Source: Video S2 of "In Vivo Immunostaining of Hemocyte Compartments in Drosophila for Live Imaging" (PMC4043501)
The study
The authors paralyse living Drosophila larvae with an acetylcholinesterase inhibitor (Dichlorvos), inject antibodies into the body cavity, and image blood cells (hemocytes) in place by confocal microscopy, alongside genetic GFP reporters.

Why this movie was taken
It tests time-lapse imaging of an injected, immobilized larva. The view is the sessile hematopoietic tissue, hemocytes adhering beneath the epidermis, in a third-instar R3-Hml>GFP larva. Green is GFP driven by Hml.delta-GAL4, used to mark plasmatocytes. Red is a mouse antibody to Hemese, a transmembrane protein of larval hemocytes, premixed with a far-red Alexa-633 secondary antibody. Single panel, no clock or scale bar seen in the supplied frames. The 50 frames represent 20 min in total (about 24 s apart if evenly spaced), played at 5 frames per second. The methods say each frame merges 5 confocal slices; whether this holds for every frame of the file is unsure. Minor movements of the larva are possible.

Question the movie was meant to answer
Where is the red antibody signal relative to the green cells, and how do the two signals behave over the recording?

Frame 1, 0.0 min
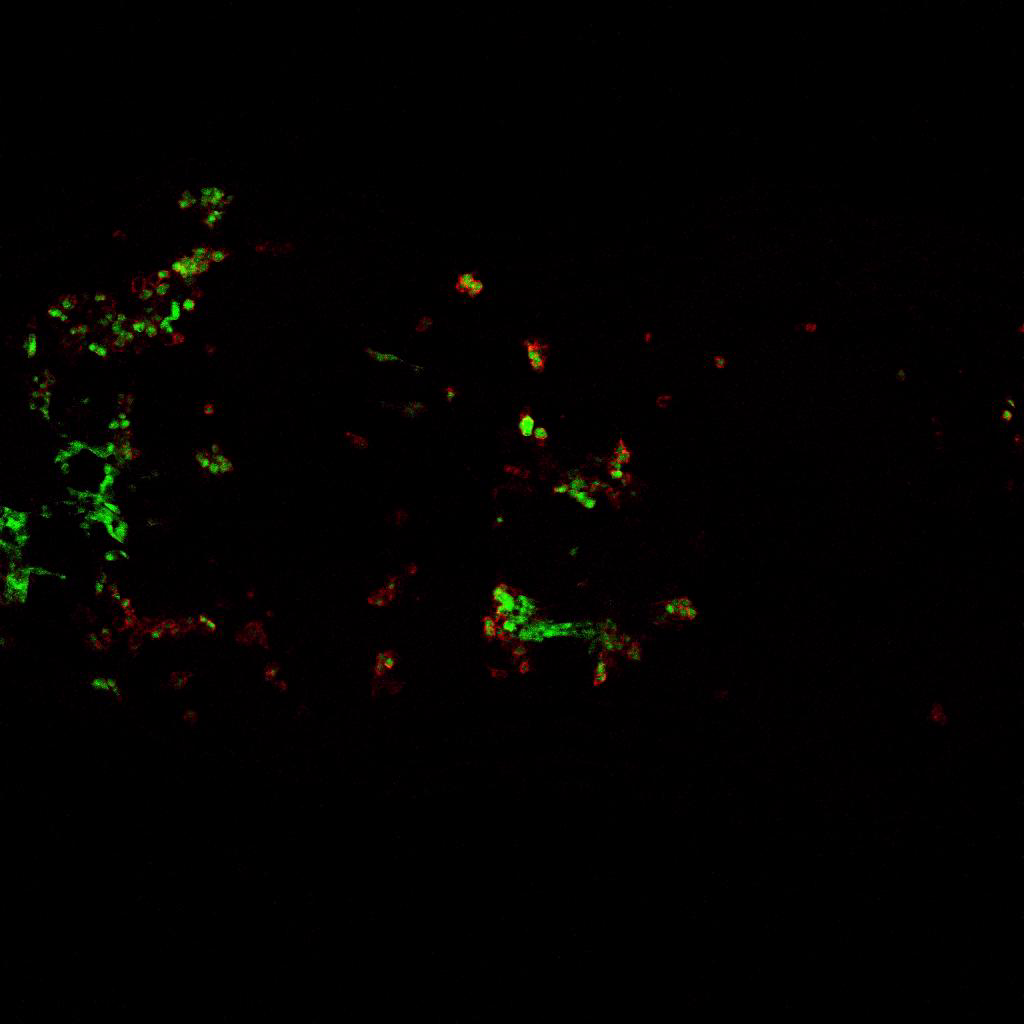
A third-instar larva keeps many of its blood cells parked rather than circulating: these sessile hemocytes adhere in clusters beneath the epidermis, bathed in hemolymph. Most larval hemocytes are plasmatocytes, macrophage-like cells that engulf debris and microbes, and from other work the sessile pool can be mobilised by wounding or infection. Hml-driven GFP fills the cytoplasm of cells with an active driver, whereas anti-Hemese, carried by the open circulation, can bind a surface protein without the cells being fixed or permeabilised. The experiment asks whether that labelling stays on the surface and whether the tissue holds together in a paralysed, living animal.

At the start, the antibody has already reached the tissue. Many rounded GFP-positive cells, in clumps and singly, carry Hemese as a rim or patches around a GFP-filled interior, as expected for a membrane protein. Labelling is uneven. Some cells show Hemese with little or no GFP, perhaps hemocytes with low Hml-driver activity or another hemocyte type. Conversely, elongated, branching GFP-positive structures show almost no Hemese; they may be spread or tightly attached plasmatocytes that antibody reaches poorly, cells with little Hemese, or non-hemocyte tissue expressing the driver. One frame cannot distinguish these, nor show whether any cell is moving.

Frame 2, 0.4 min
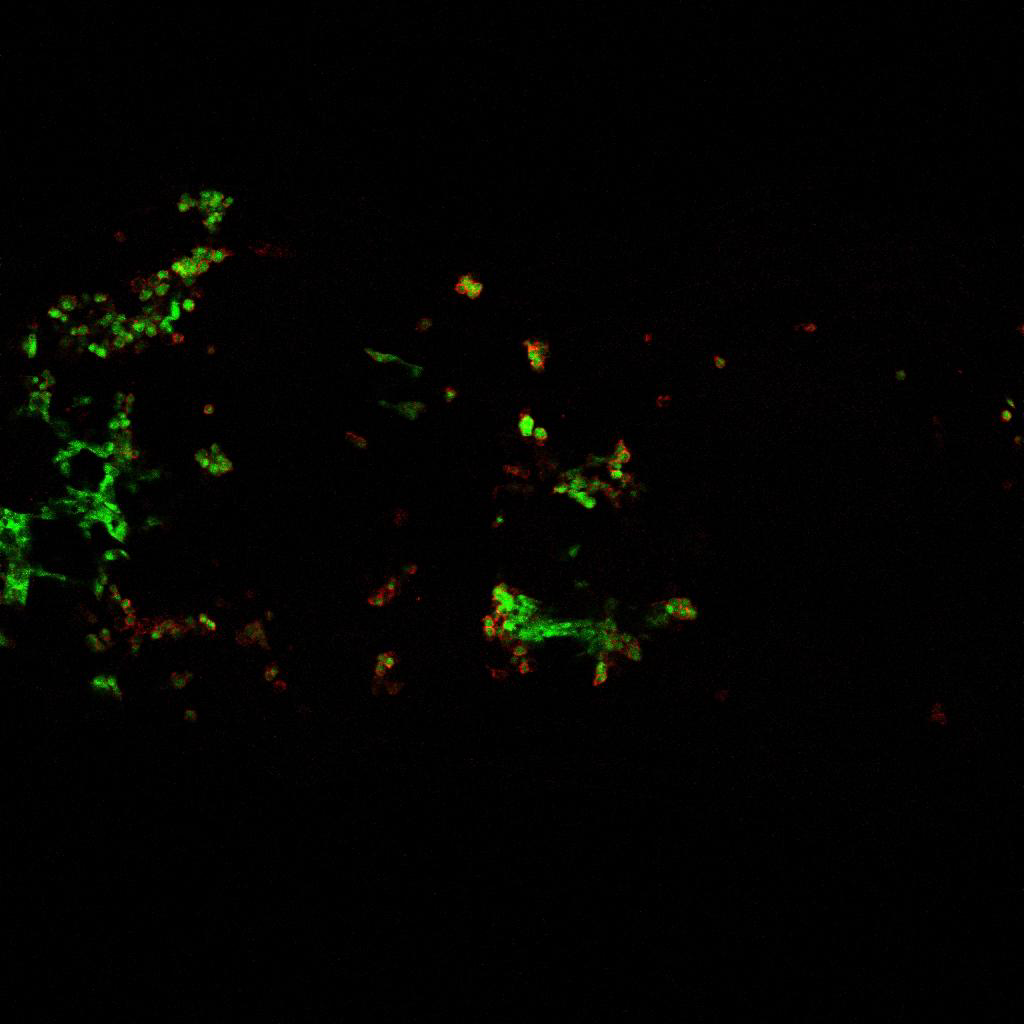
The hemocytes stay put over these 24 seconds: clumps, single cells and the branching GFP-positive structures keep their places and outlines, as expected for adherent cells in a paralysed animal. What differs is how much of their GFP shows. Cells with weak GFP gain several-fold, so faint spindle-shaped cells reveal longer bodies and processes, while the brightest cells hardly change and Hemese stays the same. Transcription, translation and GFP maturation take far longer than this, and cells spreading together or a shift in depth should also have altered Hemese. Faint GFP was therefore probably cut off by the display level of the first image, and the gain is not a cell response.

The fuller view shows that some cells that seemed to have little GFP, including an isolated one with a Hemese rim, do contain it, so apparent Hemese-only cells are not reliably a separate type. The branching structures remain almost free of Hemese despite their stronger GFP.

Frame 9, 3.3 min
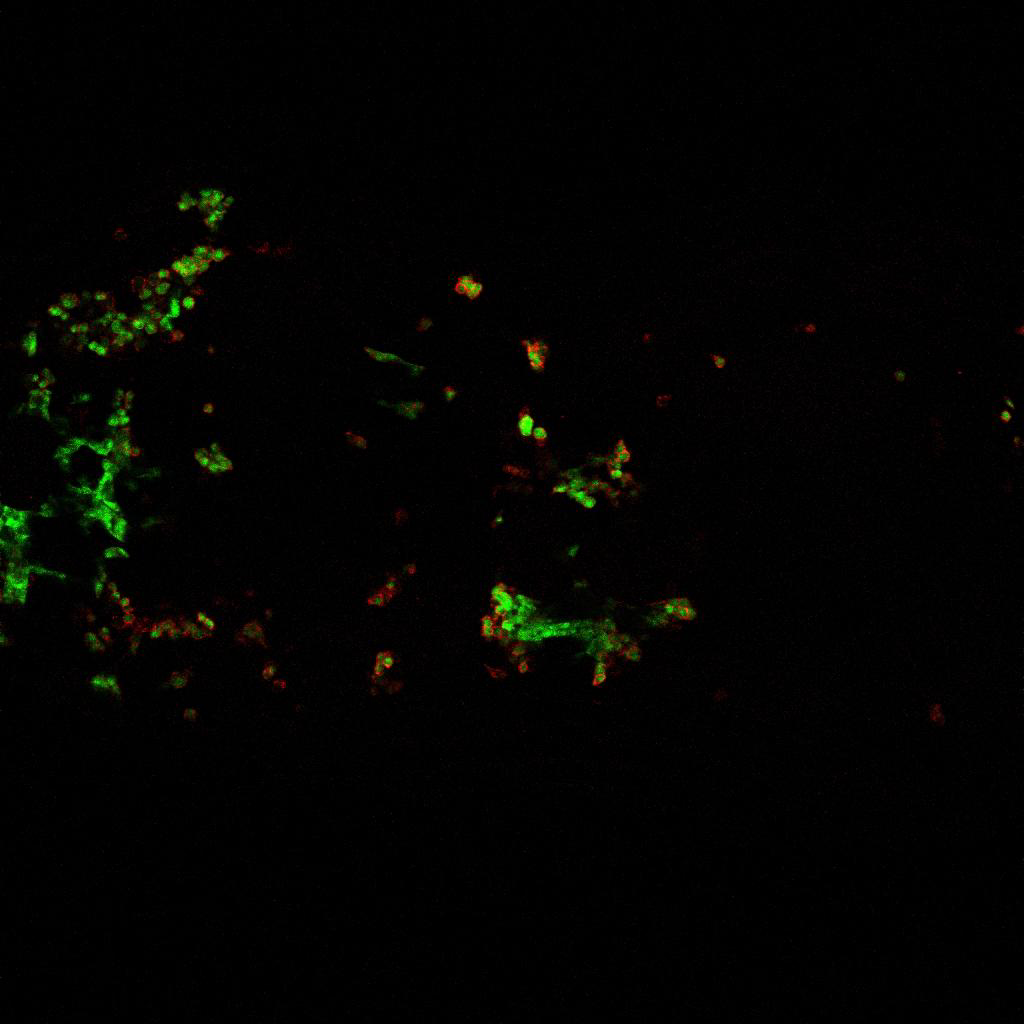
The sessile hemocytes hold their attachments through these three minutes: the same clumps, pairs and single cells remain, with no clear arrival, departure or division. In other work, sessile cells exchange with the circulating pool [PMC4359741], so this stability probably reflects firm adhesion, helped by paralysis, since body-wall contractions no longer stir the hemolymph or shear cells loose.

GFP eases by about a tenth across the tissue while Hemese holds steady, so the cells are not simply leaving view; bleaching, lower excitation or a slow depth change could each do this. Hemese still outlines GFP-filled interiors, without obvious gathering into a cap or internal spots. Bivalent antibodies can cross-link surface proteins and trigger their uptake, but none is detectable here at this resolution.

The branching GFP-positive structures stay nearly unlabelled. Antibody seeping into them within minutes should have added signal, so that delay looks less likely, although a lasting barrier, low Hemese or a different cell type all remain possible. A strand between their branches and the Hemese-rimmed cells above strengthens by 1.2 min and is faint again at the end. Its last drop is abrupt and looks like a small depth change, so it is not good evidence of retraction.

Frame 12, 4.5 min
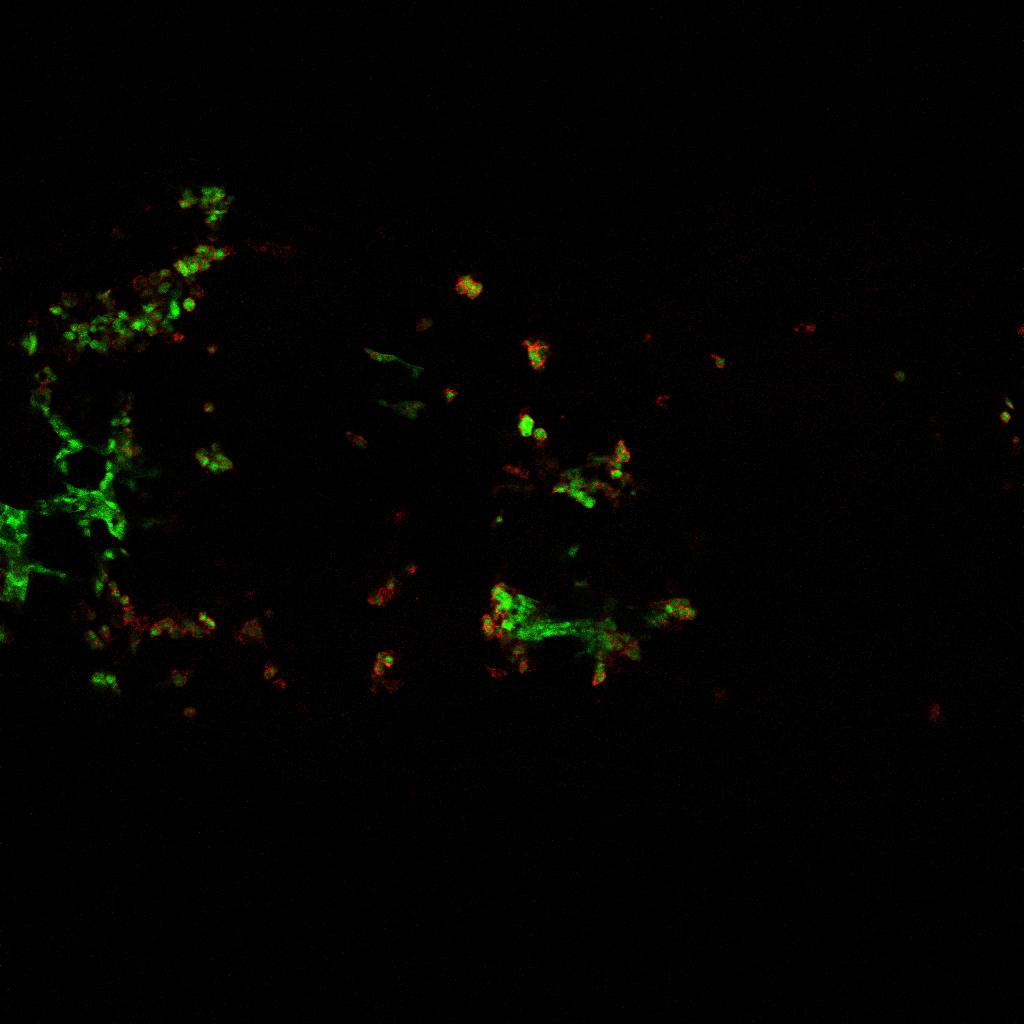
The sessile hemocytes remain anchored, while the GFP-positive network beside the larger cluster shows more of its architecture. A strand joining it to Hemese-rimmed cells above is faint at 3.3 min, partly visible over the next two images, then more than doubles in GFP along its whole length within the last 24 seconds. It does not grow from a tip, it was already visible near 1 min, and it spans several cell diameters, too far for typical hemocyte protrusion in this time. Nearby rounded cells dim at the same moment, while most isolated hemocytes elsewhere barely change. A slight local shift in body-wall depth, bringing an existing strand into the slices, is therefore likelier than outgrowth.

The network lies against well-labelled hemocytes, so antibody reaches its immediate surroundings. That makes poor regional access less likely, leaving low Hemese, a different cell type or a covering around the network itself.

In the cluster, one cell keeps a nearly complete Hemese ring around a GFP-poor interior. Because the ring suggests a cut through the cell body, weak Hml-driver activity is plausible here, and it may be a genuine GFP-low hemocyte.

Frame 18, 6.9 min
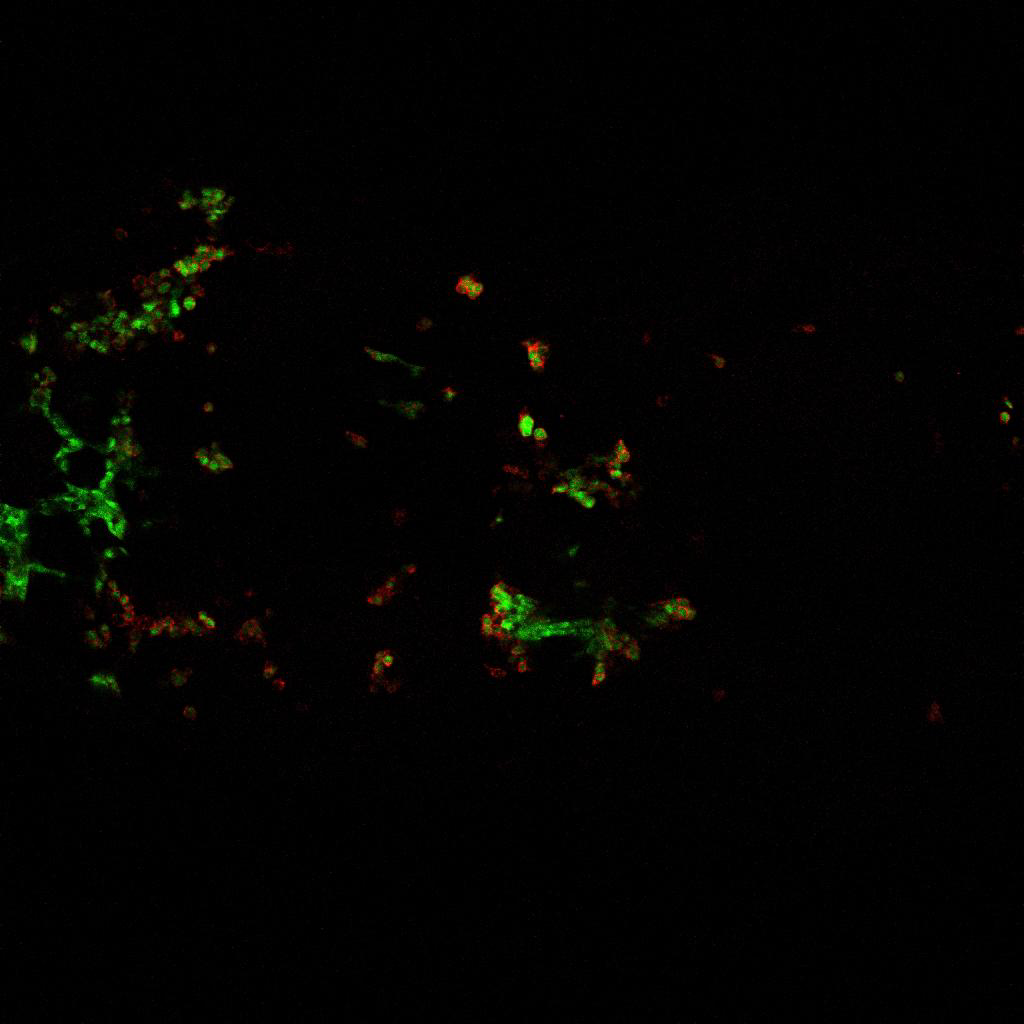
The sessile tissue is at rest: over these two and a half minutes the hemocytes keep their places, their contacts and, where they can be resolved, their outlines. No cell clearly rolls, detaches, joins a clump or divides. Macrophage-like cells can ruffle and extend small protrusions within minutes, but any such activity here is too small to separate from the flicker in faint cells. This quiet suggests firm adhesion in still hemolymph, although paralysis alone does not show that the cells are inactive.

The strand in the GFP-positive network flickers instead of growing. Its GFP falls by about a third in one 24-second step, returns in the next and halves in the one after, while both ends stay put; when it dims, the rounded cells beside it tend to brighten. This seesaw fits tissue shifting slightly through the imaged depth, since a growing or retracting process would not reverse so quickly or affect its neighbours.

GFP also declines by about a tenth across the tissue, continuing the earlier drop, whereas Hemese falls by only a few per cent. Hemese still borders the rounded cells in rims and patches and remains nearly absent from the network, with no clear sign of ongoing binding, shedding or uptake.

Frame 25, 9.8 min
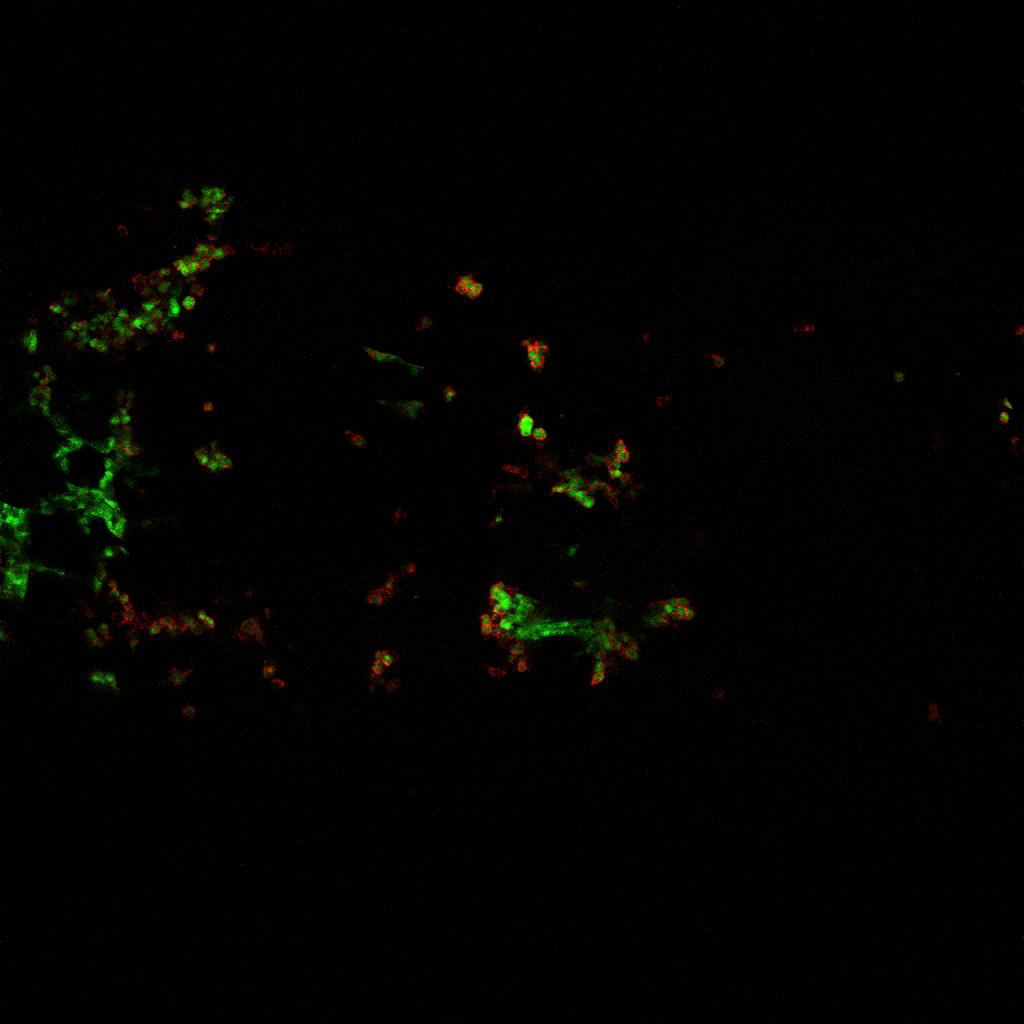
The sessile hemocytes remain at rest through nearly three more minutes: clumps, pairs and single cells keep their places and contacts, and none clearly detaches, arrives or divides.

GFP continues its slow decline across the tissue, losing about another twentieth, while Hemese hardly changes. Cells this still are unlikely to be losing their cytoplasm, so bleaching, weaker excitation or a slow depth change are likelier, and these frames cannot separate them.

The strand in the GFP-positive network dims much more, by about half. A large step comes in the first 24 seconds, a plateau follows, and a smaller loss comes towards the end, while both ends stay anchored. A retracting process should shorten or pull on its attachments, and this one does neither. Because its loss far exceeds that of the tissue around it, general bleaching cannot explain it, and a small local depth change fits best.

Hemese still borders rounded cells and barely marks the network. About ten minutes into the recording, no obvious internal Hemese spots have accumulated, and one ring-labelled cell keeps a dim centre, so any antibody uptake remains below what this view resolves.

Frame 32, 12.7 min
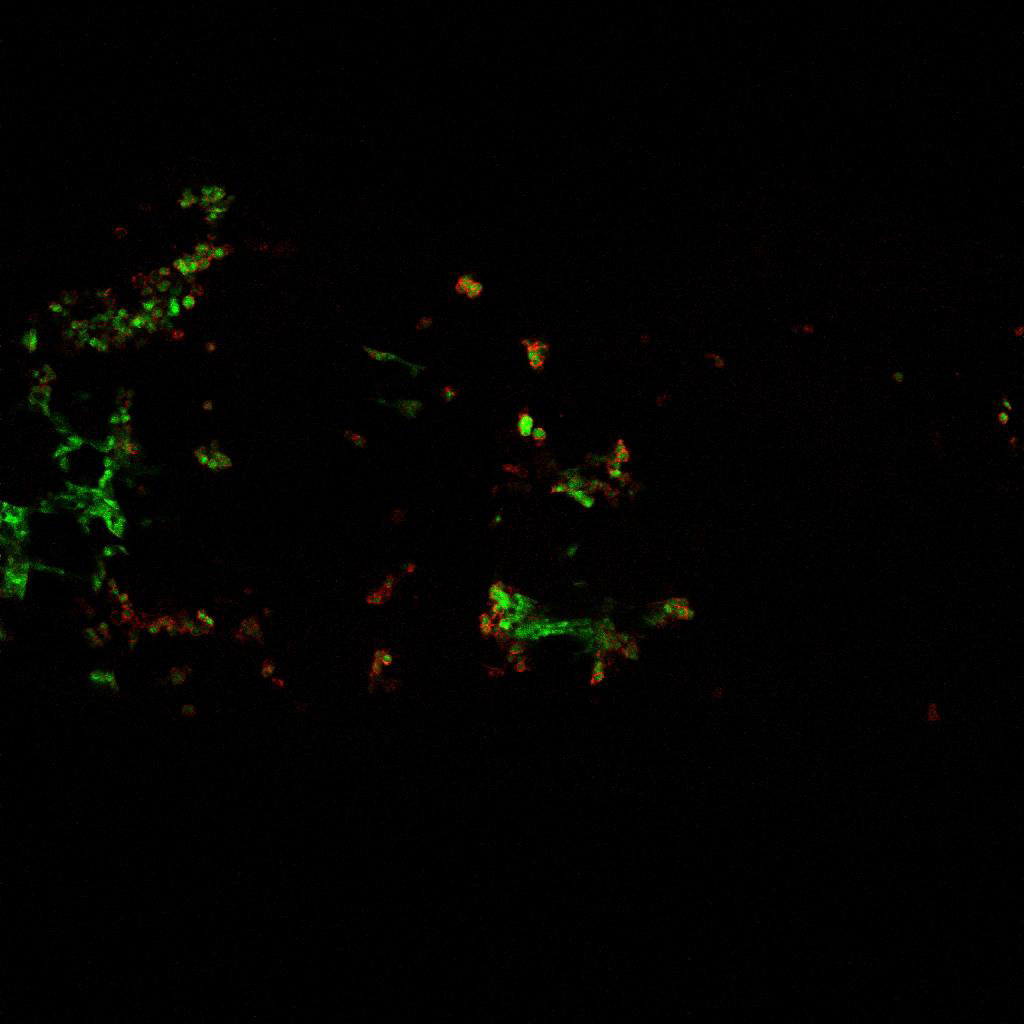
The sessile hemocytes remain attached and quiet through another three minutes: clumps, the bright pair and isolated cells keep their places and contacts, and none clearly leaves, divides or changes shape. The tissue-wide GFP decline stops at about 10 to 10.6 min, roughly 30 per cent below its level at 0.4 min, and GFP has begun to rise slightly by the end. Bleached GFP would not come back, and new synthesis is unlikely to lift all the cells together, so a change in imaging depth or excitation is favoured. The GFP-positive network holds its branch pattern, with its connecting strand thin but anchored at both ends.

A faint Hemese-positive patch beside the network strengthens from about 11 min. It is not new: it was faintly discernible in the same place from about 4.5 min and weakened around 10 min. No cell can be followed travelling to it, so a dim hemocyte near the edge of the slices is likelier than recruitment.

Hemese still edges rounded cells without obvious caps or growing internal spots, and GFP fills their interiors. The separation between the two signals has therefore lasted nearly thirteen minutes, consistent with antibody remaining mostly at the cell surface.

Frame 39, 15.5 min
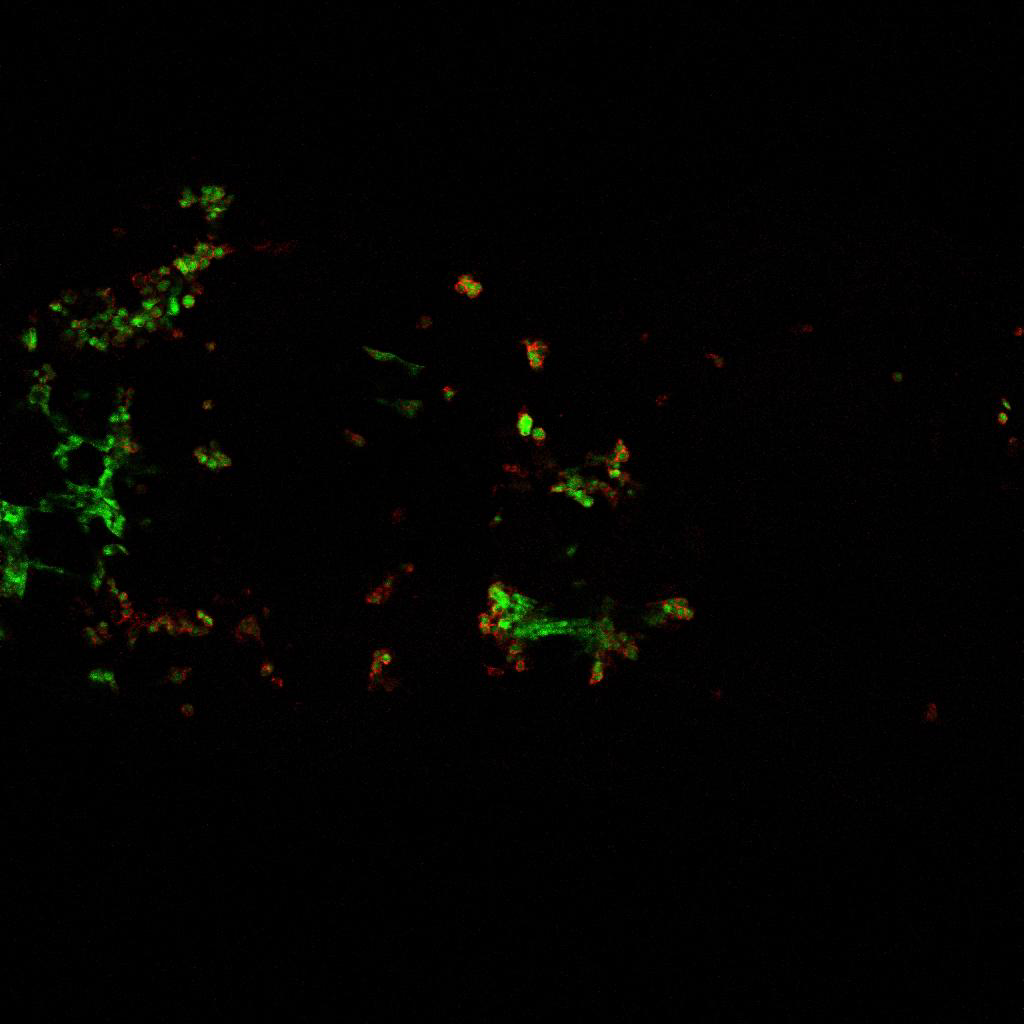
The sessile hemocytes remain anchored and quiet through nearly three more minutes: clumps, the bright pair, isolated cells and the two spindle-shaped cells keep their places and contacts, with no clear departure, arrival or division. The GFP-positive network also holds its branches, and its connecting strand stays thin but unbroken.

GFP recovers by nearly a tenth across the tissue, in clumps, single cells and network alike, while Hemese gains only about 2 per cent. A shared recovery in widely separated cells points to a common cause, such as excitation or depth; a change in GFP brightness inside the cells, for example with pH, is only a guess. Free cytoplasmic GFP would leak out if membranes ruptured, so its retention argues against widespread lysis from paralysis, antibody binding or imaging, though it does not prove full health.

Hemese still borders these cells. It looks slightly weaker on some faint cells and stronger on others, a mixed pattern that fits small depth differences better than general shedding or uptake. The weak Hemese-positive patch beside the network persists without moving, so it gives no further sign of being a migrating cell.

